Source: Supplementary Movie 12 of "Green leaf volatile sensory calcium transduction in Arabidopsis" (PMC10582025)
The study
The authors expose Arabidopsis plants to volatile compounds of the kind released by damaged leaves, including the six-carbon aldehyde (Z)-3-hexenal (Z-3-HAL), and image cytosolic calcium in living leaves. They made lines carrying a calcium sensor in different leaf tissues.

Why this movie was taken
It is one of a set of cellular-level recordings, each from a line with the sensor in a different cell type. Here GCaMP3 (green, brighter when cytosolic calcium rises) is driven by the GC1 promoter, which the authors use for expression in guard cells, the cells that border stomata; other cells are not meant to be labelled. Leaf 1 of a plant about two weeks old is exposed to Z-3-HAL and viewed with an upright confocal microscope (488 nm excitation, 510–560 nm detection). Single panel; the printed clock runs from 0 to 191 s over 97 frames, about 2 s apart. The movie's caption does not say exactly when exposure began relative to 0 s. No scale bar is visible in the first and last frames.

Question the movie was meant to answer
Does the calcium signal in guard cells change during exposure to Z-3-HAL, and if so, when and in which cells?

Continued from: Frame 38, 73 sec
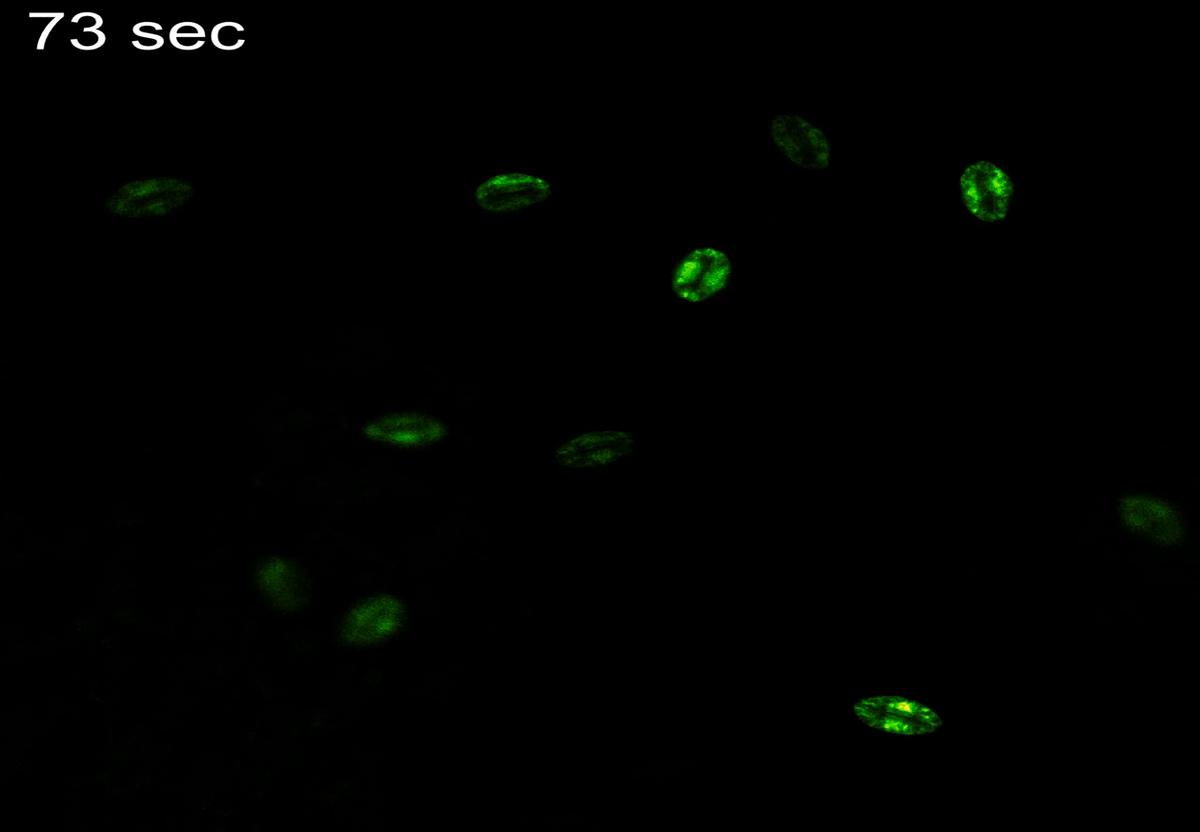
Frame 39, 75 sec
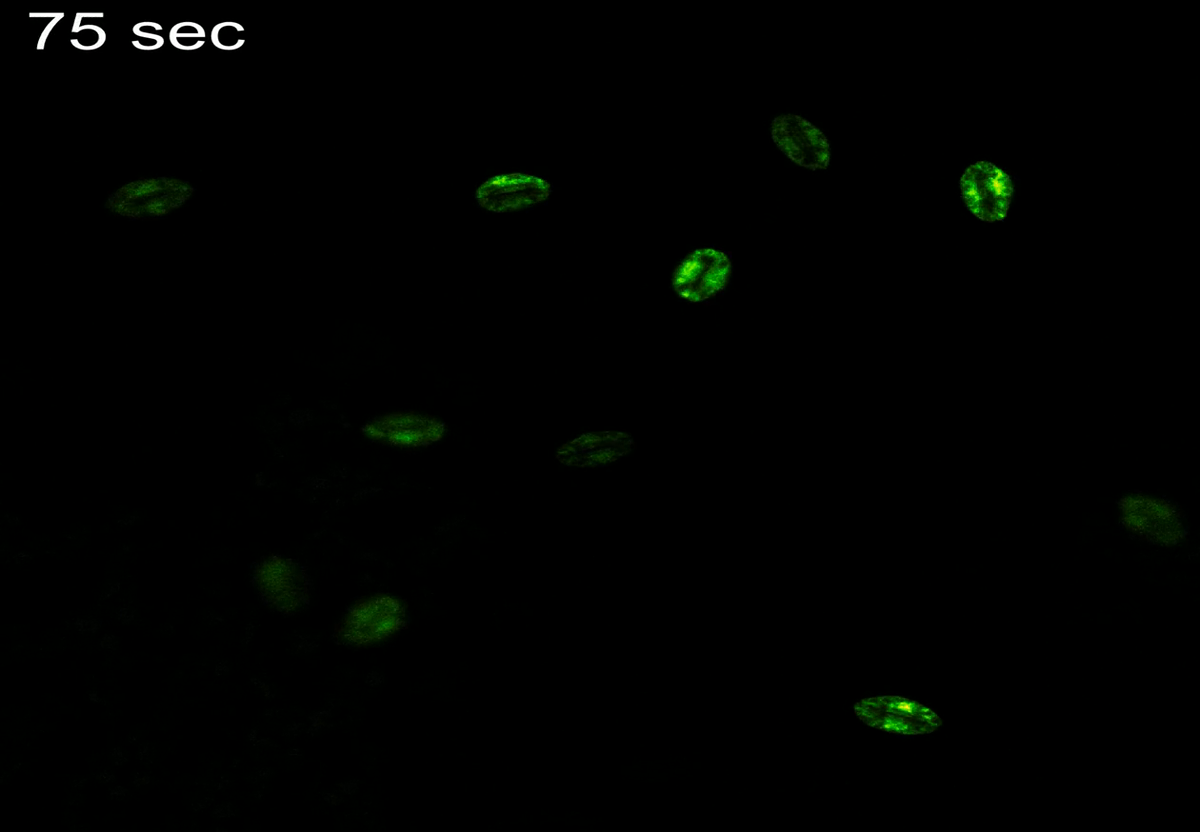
Calcium is peaking in some upper guard-cell pairs and still climbing in others, while the bottom and dim central pairs have already begun to fall. The upper right pair brightens again, most strongly in one cell's mid-length patch, to about six times rest. The outermost upper left pair reaches more than eight times its resting GCaMP3 signal. It remains much fainter than its neighbours, but starting levels differ, so faintness does not mean a weaker calcium response. The top pair gains along both cells to almost fourfold. In the inner upper left pair one sister is already about sixfold up and the other only about threefold, a lag of several seconds between cells that border the same pore.

The bottom and dim central pairs each lose about 15% in two seconds and the dimmer lower-left pair about 10%, too much for flicker, while the pair nearest the centre roughly holds. Calcium removal is probably outpacing entry in these earlier responders. Rise and fall thus overlap across the field because each pair runs a similar course with its own start time. The pores show no clear narrowing.

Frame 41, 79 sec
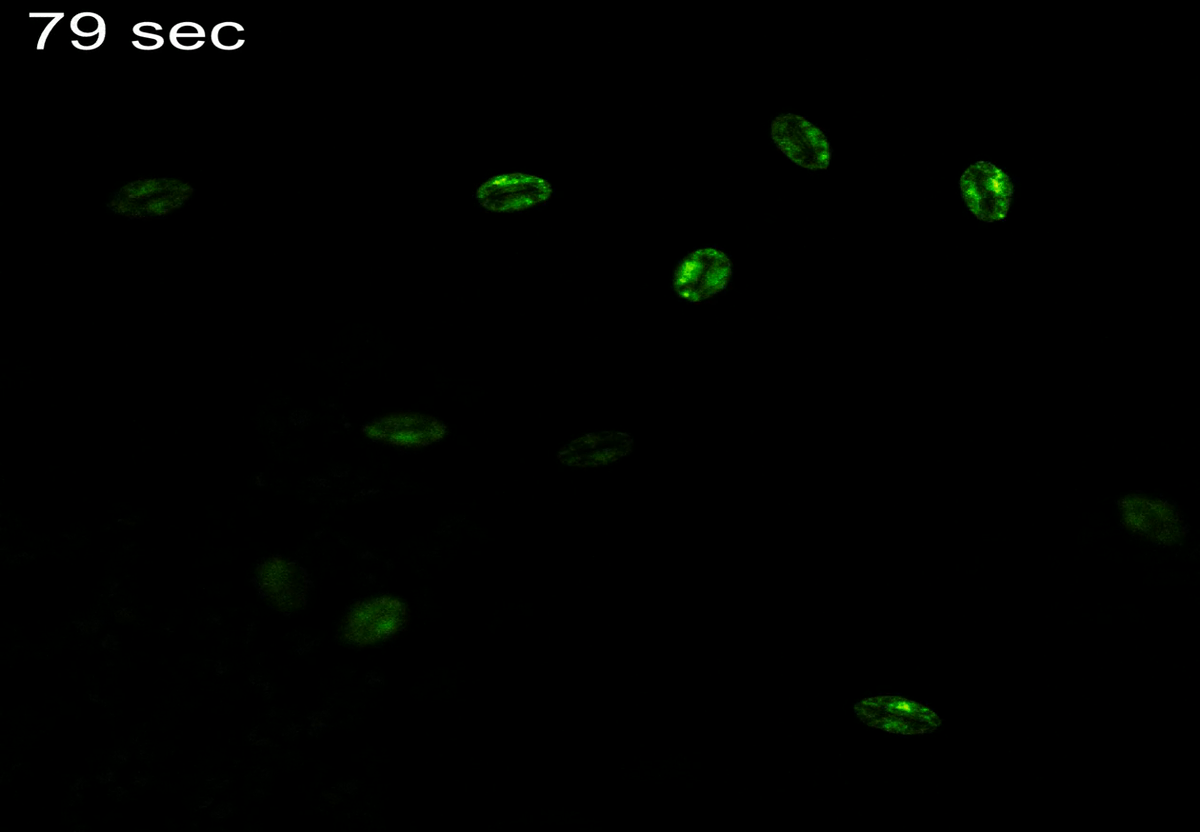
Calcium is falling in most guard-cell pairs while the top and inner upper left pairs are still rising. The bottom and dim central pairs each lose about a third of their GCaMP3 signal in four seconds, though the patch beside the bottom pair's pore stays its brightest part. The lower-left, elongated and right-edge pairs fade too. The upper right and outermost upper left pairs slip back almost as soon as they have peaked, and the pair nearest the centre dims a little. Pumps and exchangers are probably now removing calcium faster than it enters. Bleaching or a focal shift could contribute, but neither easily explains a fall this quick beside rises elsewhere.

In the top pair both sisters brighten, each to about five or six times its own rest. In the inner upper left pair, the sister that had lagged gains steeply while the one that led stays level. Decline and onset overlap, but the pairs that rose first are mostly the ones falling, which fits one response started at different moments rather than unrelated events. The pores show no clear narrowing.

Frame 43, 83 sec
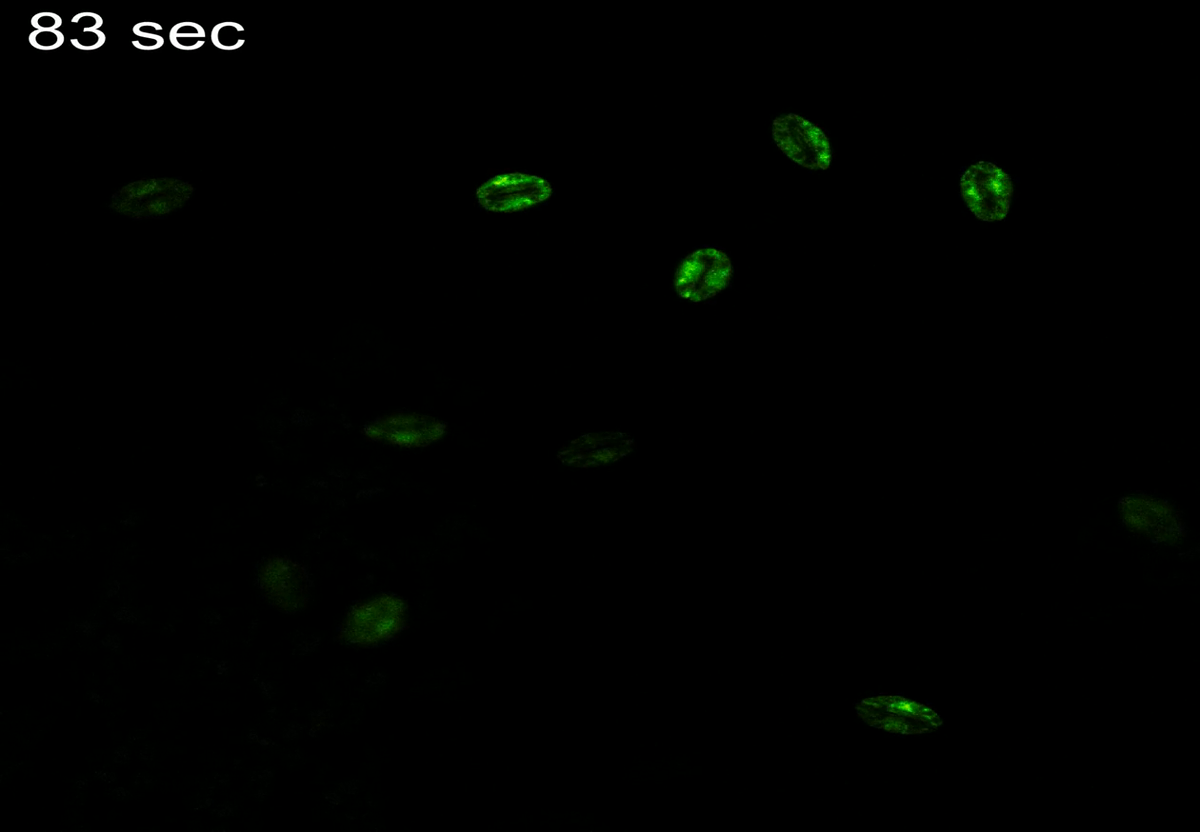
Calcium is dropping quickly in the upper right guard-cell pair while the last pairs reach their maximum. In the upper right pair, GCaMP3 loses about a fifth in four seconds, mostly from the strong mid-cell patch of one sister, while the other sister's patch changes less. The outermost upper left pair fades at a similar pace, and the pair nearest the centre loses a little from its brightest patch. Clearance by pumps and exchangers is probably well ahead of entry in the first two, but all remain several times above rest. The bottom pair, after its steep fall, is levelling out at about three times rest, so calcium removal there has stopped short of full recovery.

In the top pair, one sister gains signal along its length by 81 seconds and then holds, while its partner stays level. The two now differ by the same ratio as at rest, each about six times its own starting level, so the contrast probably reflects sensor amount or depth rather than a different calcium response. The inner upper left pair tops out, also at about sixfold, as its lagging sister finishes rising. The pores show no clear narrowing.

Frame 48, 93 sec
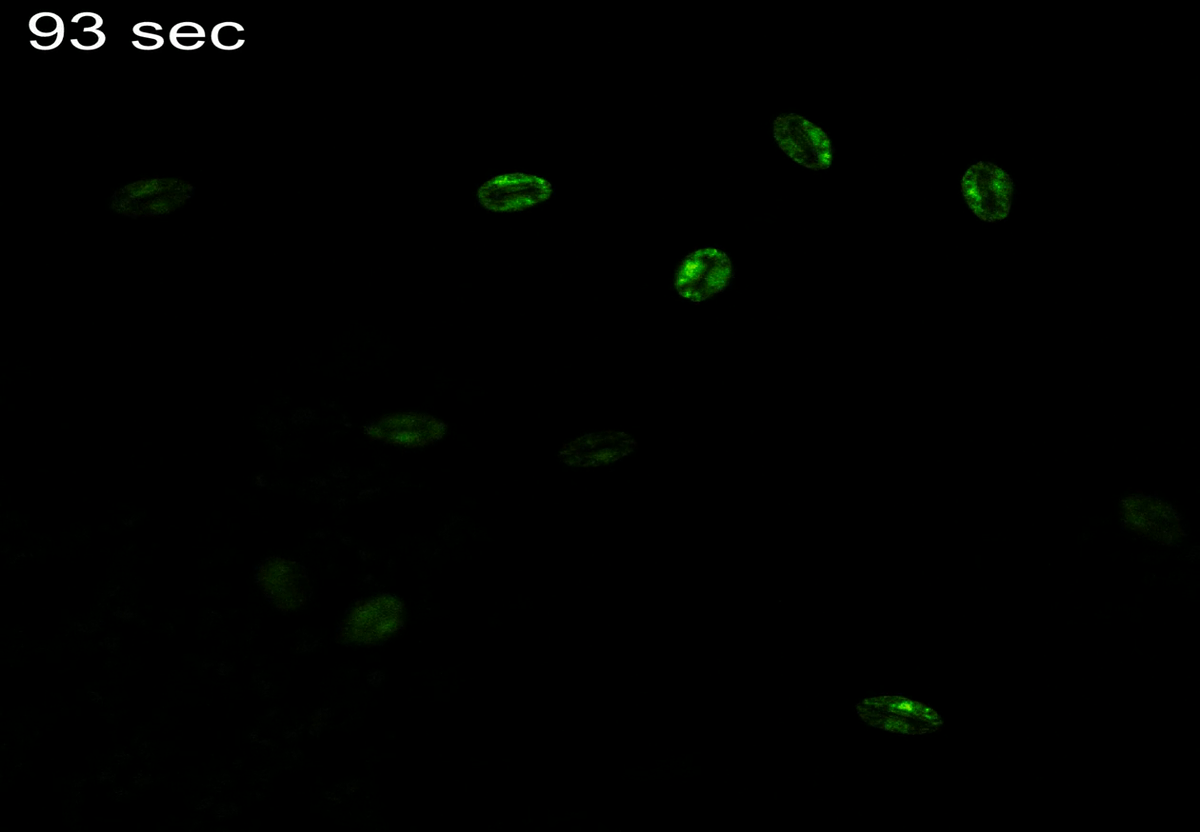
The guard cells have moved from recruitment into a slower phase of recovery: every labelled pair has responded, and calcium drifts down in most. The first falls were fast, with several pairs losing half their rise within about 8 to 14 seconds of peaking, but the descent has since slowed and every pair is still at least three times above rest. Such a two-step recovery suggests that a strong early entry or release ended quickly, while a weaker supply continues against pumps and exchangers. Bleaching may contribute, but the loss before the response was too small and uneven to be the main cause.

The right-edge and brighter lower-left pairs lose about a quarter over these ten seconds, and the upper right, elongated, outermost and inner upper left pairs fade less. In the top pair both sisters fade slightly and keep their ratio. In the pair nearest the centre, one cell regains signal in its mid-length patch while its partner dims, so the pair as a whole stays level. The bottom pair also holds, with its bright patch beside the pore. The pores show no clear narrowing.

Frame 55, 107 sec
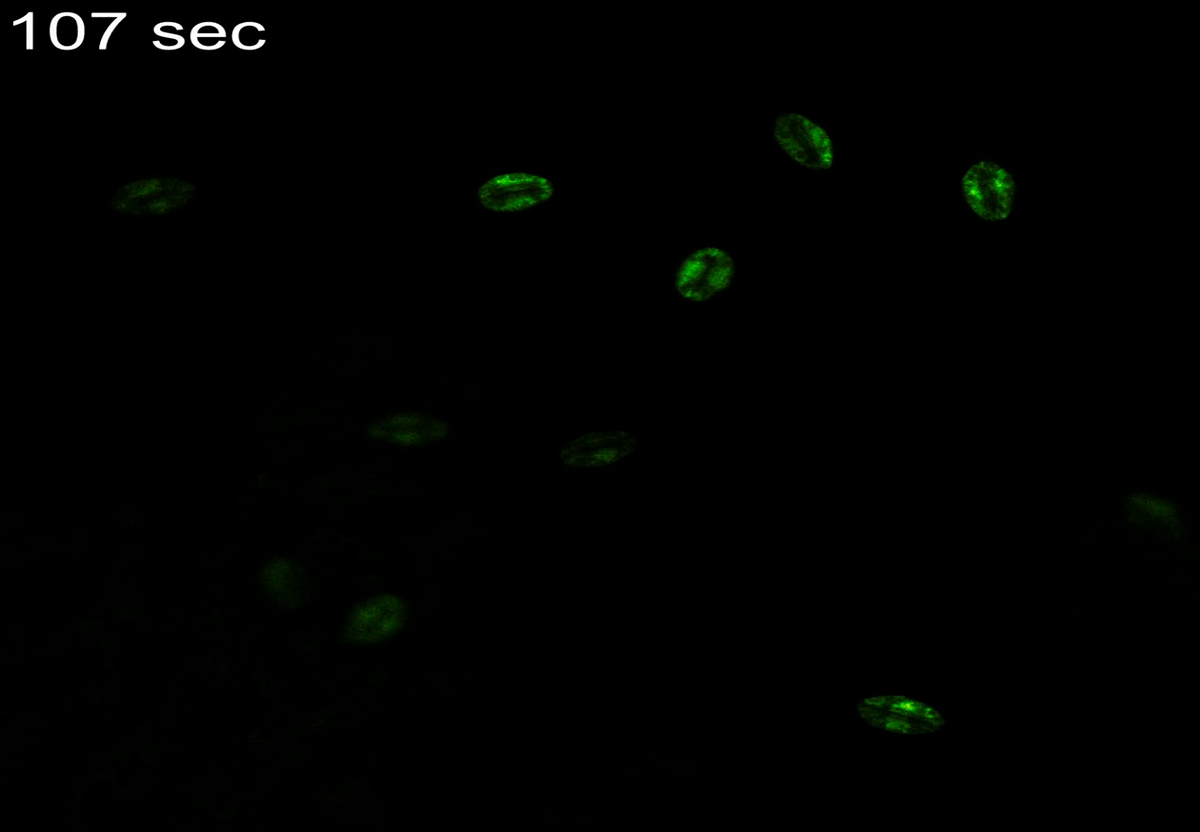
The guard cells continue an uneven recovery, and the brighter sister in the pair nearest the centre finally joins it. Its mid-length patch first gains GCaMP3 signal, peaking at about 97 to 99 seconds, then drops by 103 seconds and keeps fading, while its partner declines only gently. By 107 seconds the two sisters are much closer in brightness. Calcium entry or release in the brighter cell was probably prolonged or briefly renewed before removal took over. A focal shift should have affected both sisters more alike, although cytoplasm moving within the cell could contribute.

The elongated pair loses about a third of its signal, and the top and inner upper left pairs a little more than a tenth. In contrast, the upper right pair stops declining and ends slightly brighter, and the bottom, dim central and outermost upper left pairs stay level at about three to five times rest. Continuing calcium supply probably balances removal in these cells, and the small gains are too slight to call a second rise. The bottom pair keeps its patch beside the pore, and the pores show no clear narrowing.

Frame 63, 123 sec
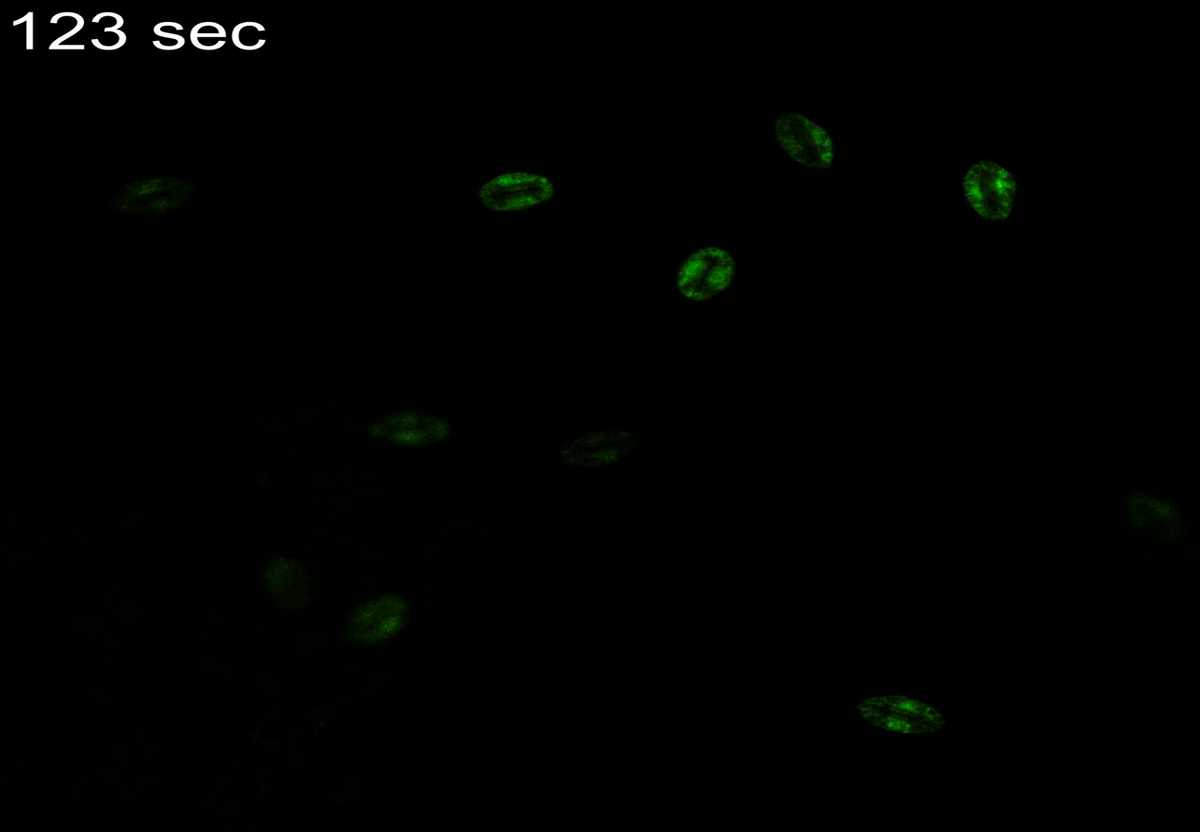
Calcium starts to rise again in the elongated guard-cell pair while most other pairs continue their slow recovery. From a low at about 109 to 111 seconds, both of its sisters regain GCaMP3 signal, by roughly a quarter at 123 seconds. The pair's outline and sharpness do not change, and neighbours carried by the same slight leaf drift do not brighten with it, so renewed calcium entry or release in this stoma is likelier than movement into focus, although a focus change cannot be ruled out.

Elsewhere, the top, inner upper left, outermost upper left, dim central, right-edge and bottom pairs each lose about a fifth to a quarter. In the bottom pair the long-lasting patch beside the pore finally fades, leaving patches of similar strength on either side. In the top pair, the sisters fade together and keep about the contrast they had at rest. The pair nearest the centre stays nearly level, its sisters now close to matched, and the lower-left pairs hold. Calcium entry has probably weakened at different rates in different stomata, letting pumps and exchangers bring most of them down. The pores show no clear narrowing.

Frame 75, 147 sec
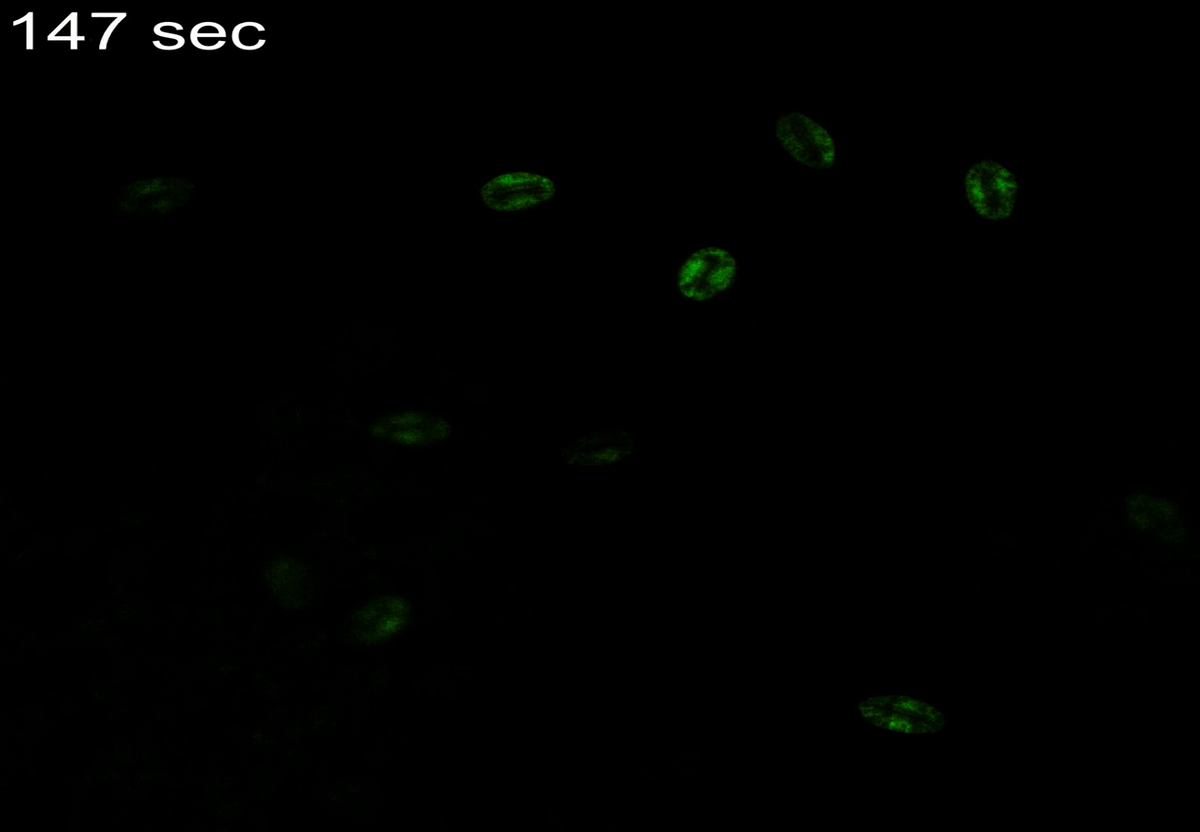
The elongated guard-cell pair completes a second calcium rise, while the others mostly keep clearing calcium at their own pace. Its two sisters brighten together to a peak at about 133 seconds, more than five times rest and roughly two thirds of the pair's first peak, then fall back by 147 seconds. Neighbouring pairs show nothing similar, so this looks like a local renewal of calcium entry or release in one stoma rather than a second wave across the leaf. Repeated calcium transients are known in guard cells from other work, and a change of focus remains possible but fits the unchanged sharpness poorly.

The upper right pair keeps a bright mid-cell GCaMP3 patch beside the pore until about 135 seconds, then fades through 143 to 147 seconds in both sisters. The top and brighter lower-left pairs fade slowly, and the dim central pair loses signal mainly in one sister. Calcium removal is probably gaining on a weakening supply in these cells. The pair nearest the centre stays level in both sisters at almost four times rest, as if entry and removal were balanced, which argues against bleaching alone as the cause of fading elsewhere. The bottom pair falls a little. The pores show no clear narrowing, so calcium has not yet led to visible closure.

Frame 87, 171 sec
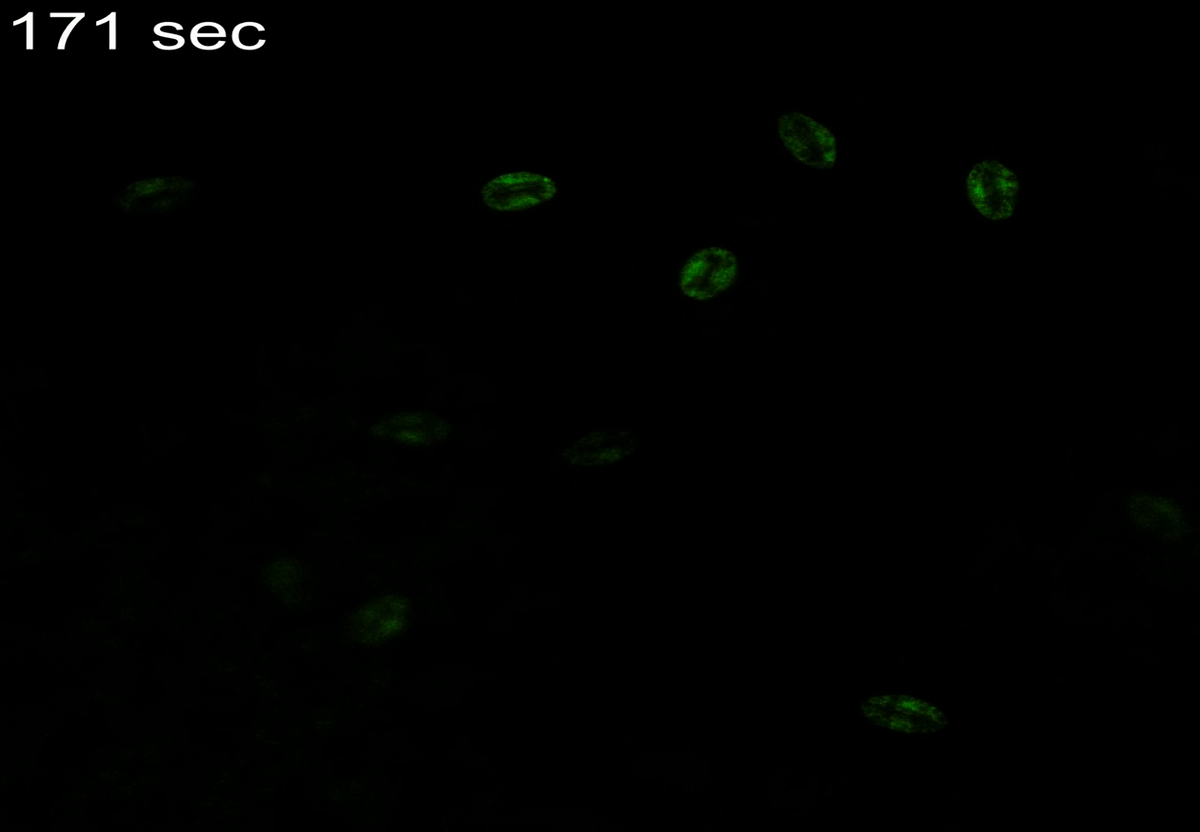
The pair nearest the centre has now joined the slow recovery: both sister guard cells lose GCaMP3 signal from about 155 seconds, and their mid-length patches are clearly weaker by 171 seconds, a loss of about a quarter. Its level stretch was therefore only a pause, probably while continuing calcium entry or release still matched removal. As that supply weakens, pumps and exchangers can draw calcium down in both cells together.

The elongated pair falls back after its second rise, and the bottom and dimmer lower-left pairs also fade, while the upper right and brighter lower-left pairs decline only slightly. The top and inner upper left pairs instead recover a little, gaining roughly 15% in both sisters from about 147 to 159 or 165 seconds before slipping back. That could be a weak renewed calcium supply, but neighbouring upper pairs gain almost in step, so a small focus change may explain it. Either way, uniform bleaching is a poor sole explanation for the losses elsewhere.

The pores still show no clear narrowing, so visible closure has not followed within about 110 seconds of the first response.

